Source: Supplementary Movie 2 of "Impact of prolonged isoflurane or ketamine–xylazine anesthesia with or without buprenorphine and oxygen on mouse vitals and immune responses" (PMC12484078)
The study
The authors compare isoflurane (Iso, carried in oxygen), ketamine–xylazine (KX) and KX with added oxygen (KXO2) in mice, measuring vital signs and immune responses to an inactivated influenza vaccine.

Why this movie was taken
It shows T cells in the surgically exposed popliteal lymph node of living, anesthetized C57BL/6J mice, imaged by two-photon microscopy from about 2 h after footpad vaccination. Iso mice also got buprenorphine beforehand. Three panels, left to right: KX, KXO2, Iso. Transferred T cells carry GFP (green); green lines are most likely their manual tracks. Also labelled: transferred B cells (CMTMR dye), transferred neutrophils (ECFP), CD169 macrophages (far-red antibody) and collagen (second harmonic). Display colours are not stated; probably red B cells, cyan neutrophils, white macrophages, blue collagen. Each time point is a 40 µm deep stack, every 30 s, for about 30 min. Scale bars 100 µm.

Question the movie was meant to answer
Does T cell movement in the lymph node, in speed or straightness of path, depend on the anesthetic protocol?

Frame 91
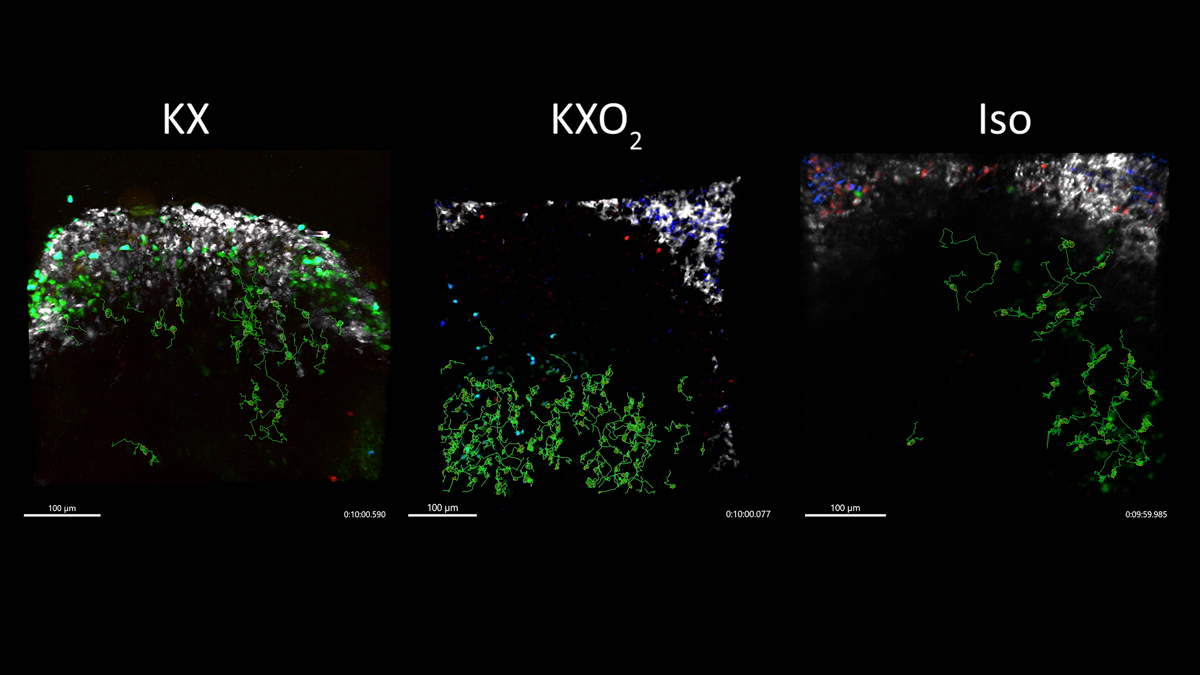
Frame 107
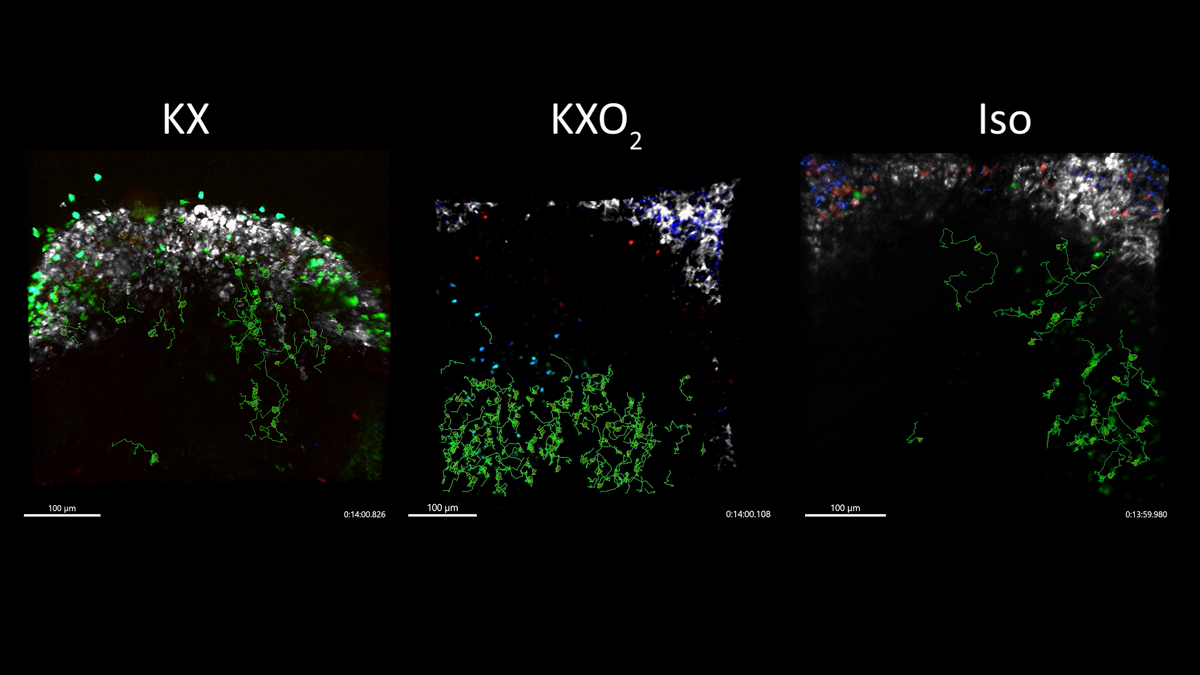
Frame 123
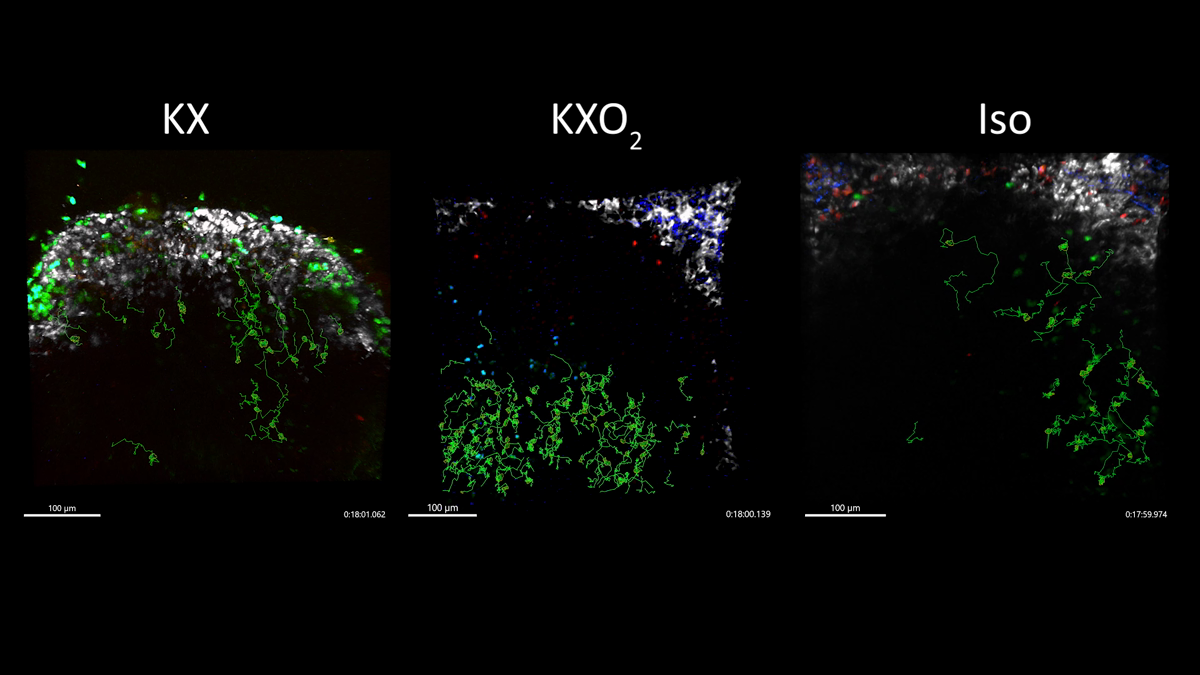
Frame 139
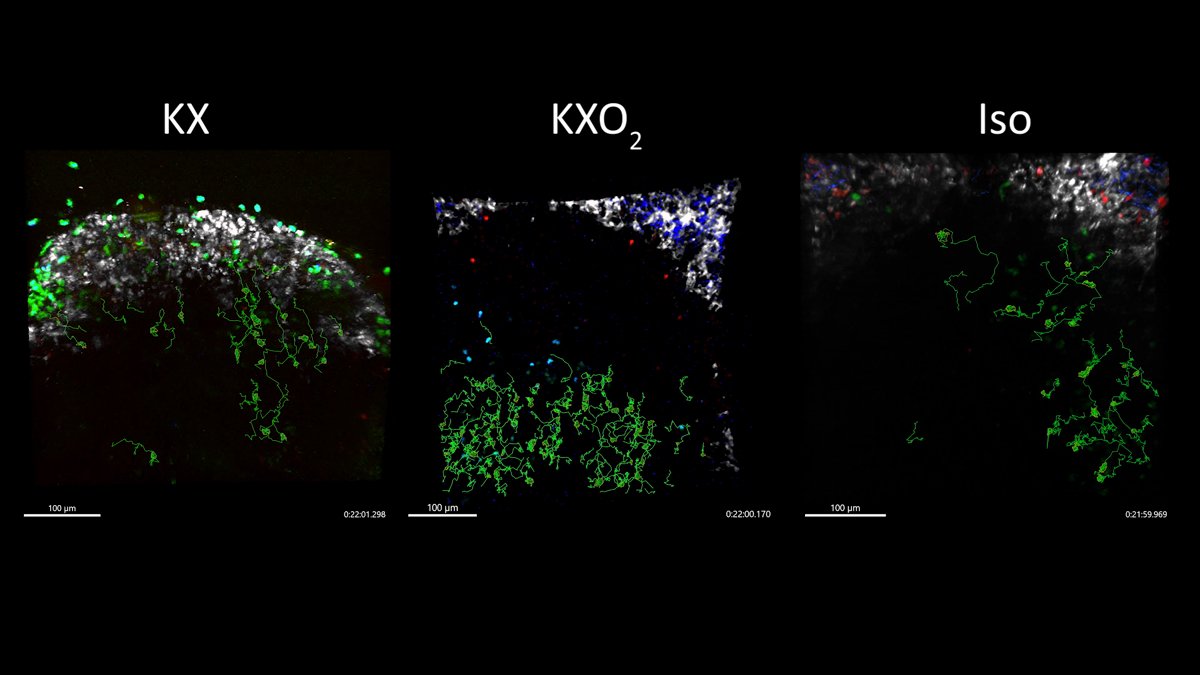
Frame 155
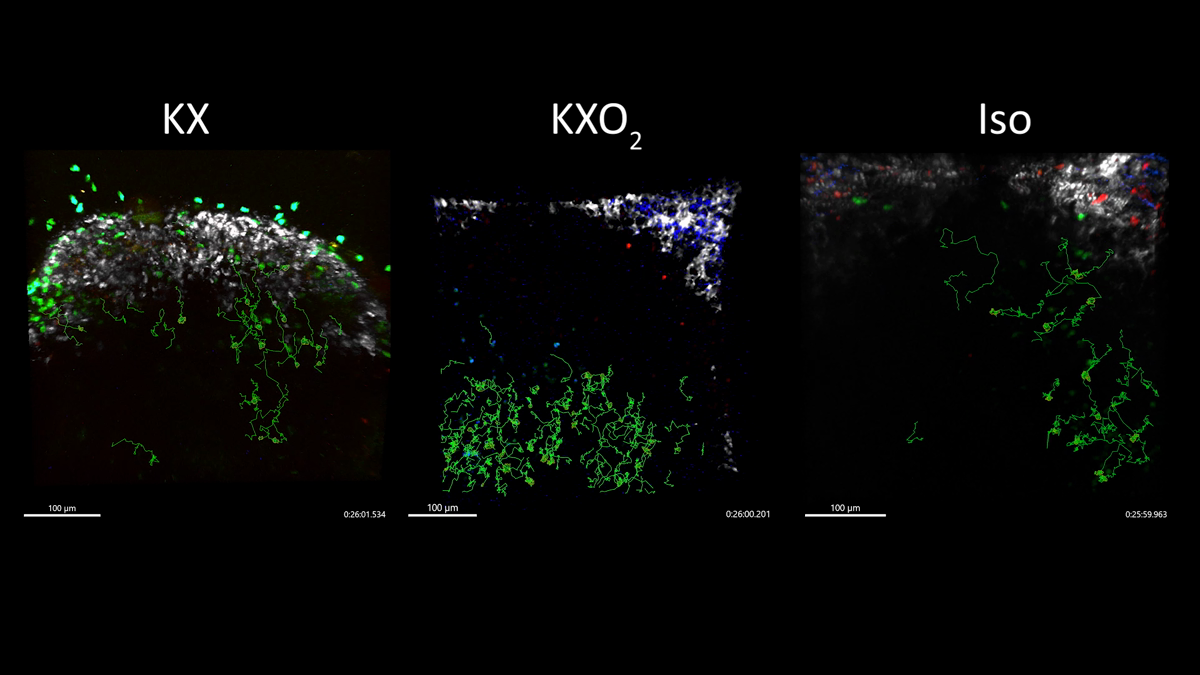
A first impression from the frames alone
A cell outside the capsule crawls away from the node, then stops. Seen: a bright double-signal cell appears outside the capsule at about 11.5 min (frame 98). Over roughly 7 min it shifts outward and sideways by about 40 µm (my estimate from the close-ups), then nearly stops and elongates from about 17-19 min. Over the same period the capsule and the autofluorescent body on it do not move outward, and the older capsular cell stays close to the capsule. This contradicts my earlier note that the cell stays close by. Inference: tissue drift cannot explain it, because over the whole movie drift is inward. At about 5-6 µm/min it is active crawling on or in the tissue over the node, perhaps a neutrophil following a cue from the surgical surface. Floating in the immersion fluid is less likely because the movement is slow and ends in a stop.

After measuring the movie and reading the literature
Neutrophil moves above the lymph node, then stops
One labelled cell (1 cell in 1 recording), which the authors themselves drew as a neutrophil track, moves about 45 µm in 6.5 minutes just outside the lymph node of a ketamine–xylazine mouse and then stays put for 10 minutes; why it moves is untested.

What could not be tested comes first. This is one cell in one recording. Its 3D position, what it moves on and any cue are not visible, and no other recording shows enough space outside a node for a repeat.

The first reader's observation is nevertheless there. Tracked every 30 s, the cell appears at 11.0 min, dithers until 13.0 min, then moves 45 µm in 6.5 min on a nearly straight path (straightness 0.87). From 19.5 min to the end its net shift is 7 µm. Steps never exceed 6.5 µm and the cell is isolated, so two cells in sequence are unlikely.

Movement of the whole node does not explain it. The older capsular cell shifted 6.6 µm, mostly inward, and the autofluorescent body about 7 µm inward and to the right. Of 8 exterior tracks in the same window, this cell moved 42 µm and the other 7 moved 3-30 µm in mixed directions. Local carriage by a film or loose tissue remains possible, though the 10 min stop argues against it. I put active crawling at about 75%.

One argument failed. Total path speed, 8 µm/min, resembles the KX mean in Fig 5b, but cells going nowhere give 3-9 µm/min. Only net displacement and straightness support the run.

Two parts of the story need trimming. The cell is not seen to leave the node: it appears already about 30-40 µm beyond the macrophage edge, so it probably entered the imaged slab from above or below (inference). And elongation does not mark the stop. Attraction to the surgical surface is speculation.

Identity rests mainly on the authors. Movie 1 contains the same KX recording, and one drawn neutrophil track follows this path, a median 1 pixel from mine after registration. Colour alone cannot separate it from a T cell. The authors therefore already tracked this cell, but the text I read does not discuss cells outside the capsule or stopping.

It is the largest run among 17 scored exterior tracks, yet not a different kind: the next runs are 41 and 34 µm, unverified by eye. Objects outside the node rise from 1 to 16 during the movie, while the node sinks.

The same group described neutrophils switching between directed migration and arrest in this node after this vaccine (PMC6881817). Only the place is new, and injury-driven recruitment to an exposed node would be an ordinary cause. This is one real, mostly ordinary cell.

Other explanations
1. Local passive motion with loose tissue, a film or fluid, about 15-20%. For: node submerged in PBS, streaked particles near it at frames 121 and 128, nothing tracked at its own height nearby. Against: the older cell about 30-40 µm away did not share it, and it stopped for 10 min.
2. A T cell rather than a neutrophil, about 10% (separate from the cause of motion). For: strong green signal, blue/green 0.46, two nearly green-only time points (157, 167), and overlapping ratios inside and outside. Against: first detected in blue, authors' neutrophil track. ECFP bleed into green is established knowledge.
3. Two cells in sequence, under 3%: continuous isolated track.
4. Node drift or display artefact, under 2%.
5. Directed response to a cue versus random persistent run: not separable with one cell. 8 of 20 exterior tracks gained at least 10 µm in height over the envelope, 1 of 20 lost that much, 11 changed less; the sinking node contributes to this.

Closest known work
Nearest: PMC6881817 (opened, passages). Same group, same node, UV-inactivated influenza vaccine; defines directed migration, patrolling and arrest and shows neutrophils switching between them. Same: cell type, vaccine, run then arrest, about 2 h window. Differs: passages read concern cells in vessels, node or subcapsular sinus. Left as new: only the place, outside the capsule of an exposed node, in one cell.
PMC4401519 (opened, passages): neutrophils in inguinal nodes; passages read do not report crawling outside the capsule.
PMC8231499 (opened by keyword, no match; abstract): lymph-derived neutrophils stay in subcapsular and medullary sinuses.
PMC12759063 (opened, passages): Immunemap tracks; neutrophils mainly patrolling and arrested.
PMC2569002 not openable. PMC4479041 abstract only.

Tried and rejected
Path speed as evidence of crawling, and its match to Fig 5b: rejected, since stationary exterior cells give 3-9 µm/min. Elongation as a marker of the stop: rejected. Identity from blue/green ratio alone: rejected, outside median 0.49, inside 0.31, broad overlap. Uniqueness: only partly; this cell has the largest 6.5 min displacement of the 17 exterior tracks long enough to score (45 µm; next 41 and 34 µm), but another is as straight (0.88). Automatic tracks link at up to 9 px and may swap identities in the dense left flank, so those 41 and 34 µm runs are not verified by eye. A first crop missed the panel and was redone. Searches for neutrophils outside a node capsule found nothing on point; this is a limited search of open papers.

